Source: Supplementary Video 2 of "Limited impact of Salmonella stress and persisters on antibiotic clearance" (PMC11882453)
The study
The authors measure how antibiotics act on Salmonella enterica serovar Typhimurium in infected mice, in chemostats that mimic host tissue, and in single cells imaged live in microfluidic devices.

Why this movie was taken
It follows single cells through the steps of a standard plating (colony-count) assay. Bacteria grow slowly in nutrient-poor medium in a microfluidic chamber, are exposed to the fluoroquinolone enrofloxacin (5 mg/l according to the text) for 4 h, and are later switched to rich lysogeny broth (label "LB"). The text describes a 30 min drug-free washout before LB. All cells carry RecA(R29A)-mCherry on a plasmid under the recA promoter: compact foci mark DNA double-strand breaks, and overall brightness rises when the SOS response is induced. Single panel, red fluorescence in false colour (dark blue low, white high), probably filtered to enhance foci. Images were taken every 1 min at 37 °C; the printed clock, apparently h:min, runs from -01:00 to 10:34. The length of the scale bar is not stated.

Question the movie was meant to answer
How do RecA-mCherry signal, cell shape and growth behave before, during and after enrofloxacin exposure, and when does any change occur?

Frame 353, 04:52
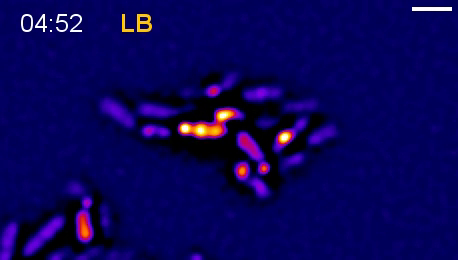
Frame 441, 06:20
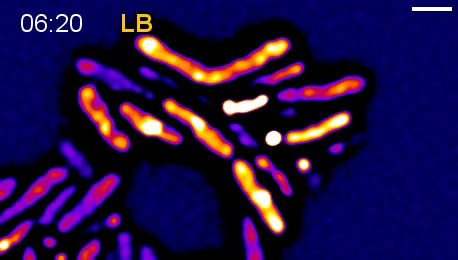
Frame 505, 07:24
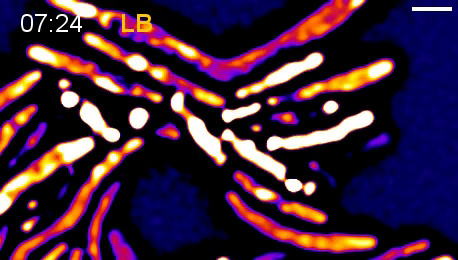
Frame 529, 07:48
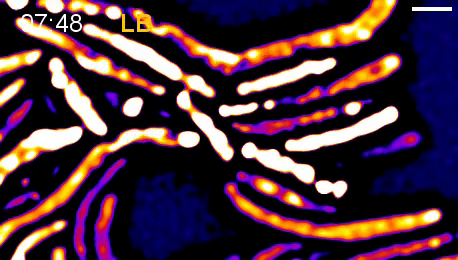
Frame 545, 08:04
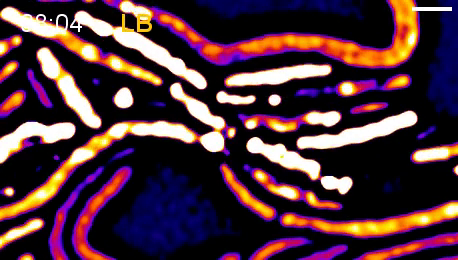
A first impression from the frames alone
Most visible damage response and signal loss comes after enrofloxacin is gone, during the rich-broth step. Seen: through most of the 4 h exposure the cells stay short and dim, and some still divide. Sustained RecA-mCherry rise begins only at about 03:52. Foci, filaments and saturation follow in LB, and abrupt loss of whole filaments starts hours later, from about 08:36. Established: fluoroquinolone complexes become lethal breaks more readily when replication and transcription run fast. Inference: cells leave the drug with latent lesions, and the nutrient shift turns these into breaks, SOS and death. A colony count would then partly measure what the plating medium does to exposed cells, not only killing under the drug. LB alone gives early foci in unexposed cells (companion movie), so the drug-specific part is the sustained brightening, filamentation and lysis.

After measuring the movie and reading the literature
Damage after drug removal; movie's exposure label conflicts
Salmonella exposed to enrofloxacin show most of their DNA-damage signal after the drug is gone and rich broth arrives, as the paper itself reports, but the three quiet hours labelled as drug exposure may be a labelling error, because the paper's Fig. 3b shows the same colony as a 1-hour exposure.

The first reader saw cells that stay dim through most of a 4 h enrofloxacin exposure, then light up with RecA-mCherry, filament and lose signal after a shift to rich broth, and inferred that colony counts partly measure the plating medium.

The sequence is largely there. Very bright pixels are absent to printed 03:48, appear by 04:06 and grow for hours in LB. Two corrections: foci begin near 03:08, and about 7-8 of 22-23 cells brighten before LB. Two abrupt losses were followed by eye at 08:36-09:02; lysis is inferred.

One companion movie per condition separates the contributions. Unexposed cells given LB show a short burst of foci, then grow dim. Exposed cells kept in poor medium, under a different, declining dose, saturate anyway within hours but elongate less. This goes against the strong form of the claim: SOS brightening does not need LB. The untested arm is a matched exposure kept in poor medium, with a death marker.

The paper states and plots this conclusion with hundreds of cells, a no-LB arm and poor-medium plating. E. coli work had already pointed to recovery. The biology is therefore published.

One thing remains. The paper's rate under drug predicts about 10.7 long foci in the first 3 h; none was detected (P about 2e-5; the untreated rate gives about 0.2), although the detector undercounts moving foci. Reflected, the movie is the colony of Fig. 3b: 4 of 4 panels match by eye at an offset of about 3 h, and 13 of 14 cell positions fit, against 5-9 unreflected and 5-8 in another movie. That fit does not date the panel; the eye match of foci and late shapes does. Fig. 3b is captioned 1 h; the video is printed and described as 4 h. Foci then start about 10 min and brightening about 52 min after printed 03:00, as in the companion drug movie, and 14-15 of 22-23 cells not bright at 04:28 is near the 1 h curve, not the 4 h curve (P 0.002-0.003). Against, or at least silent: colony growth shows no break at 00:00 or 03:00.

The likeliest reading is that the first 3 h marked ENR are undrugged growth; a wrong figure caption or late drug arrival is not excluded. Raw files or the authors could settle it. The paper's conclusion does not rest on this movie's label.

So: post-exposure damage, real and published; long latency under drug, probably a label error, in one field, from a filtered display.

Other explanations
Fig. 3b caption or stamps wrong and the video truly 4 h: about 0.13; would need almost no damage for 3 h at saturating drug. 
Drug reached this chamber about 3 h late and the authors re-zeroed one version: about 0.05; would give both labels and the lag; not testable here.
LB shift alone explains everything: unlikely; movie 1 shows a transient burst, then dim dividing cells (1 movie).
Drug-driven SOS independent of LB: true for brightening in movie 3 and for about 7-8 of 22-23 main-movie cells before LB; not shown for filaments and loss. Movie 3 had 7 h of declining dose and is not a matched control.
Display or bleaching: filtering and saturation distort magnitude, not onset or shape. Early dimming may be bleaching or dilution.
Loss is displacement rather than lysis: not excluded.

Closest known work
Nearest: PMC11882453 (source, opened): same finding, same experiment, quantified, with nearly the control the reader proposed. Nothing biological is left as new; only the label mismatch remains.
PMC8406316 (opened, passages; E. coli, stationary phase): recovery after ofloxacin decides survival and blocking growth then raises it; different organism and growth state; reports no such rescue for exponential-phase cells, which limits generality.
PMC6414640 (opened, passages; E. coli, stationary phase): filamentation and SOS after ofloxacin removal, and cites earlier work that repair is needed only in recovery.
PMC8877308, PMC13592689, PMC12074638: search openings only, not opened.
One search for a correction returned none; weak evidence.

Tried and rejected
Colony area as a growth gauge: no break at 00:00 or 03:00, too threshold-dependent. Point fit to date Fig. 3b panel 1: identifies the colony but cannot date it; the planned movie-3 comparison failed with a script error, so controls are unreflected fits and 2 movie-1 frames only. Pixel registration was impossible because figure files are not available to scripts. Comparing brightness between movies: scaling differs. Plain rotation without reflection: no match. Only odd frames decoded.

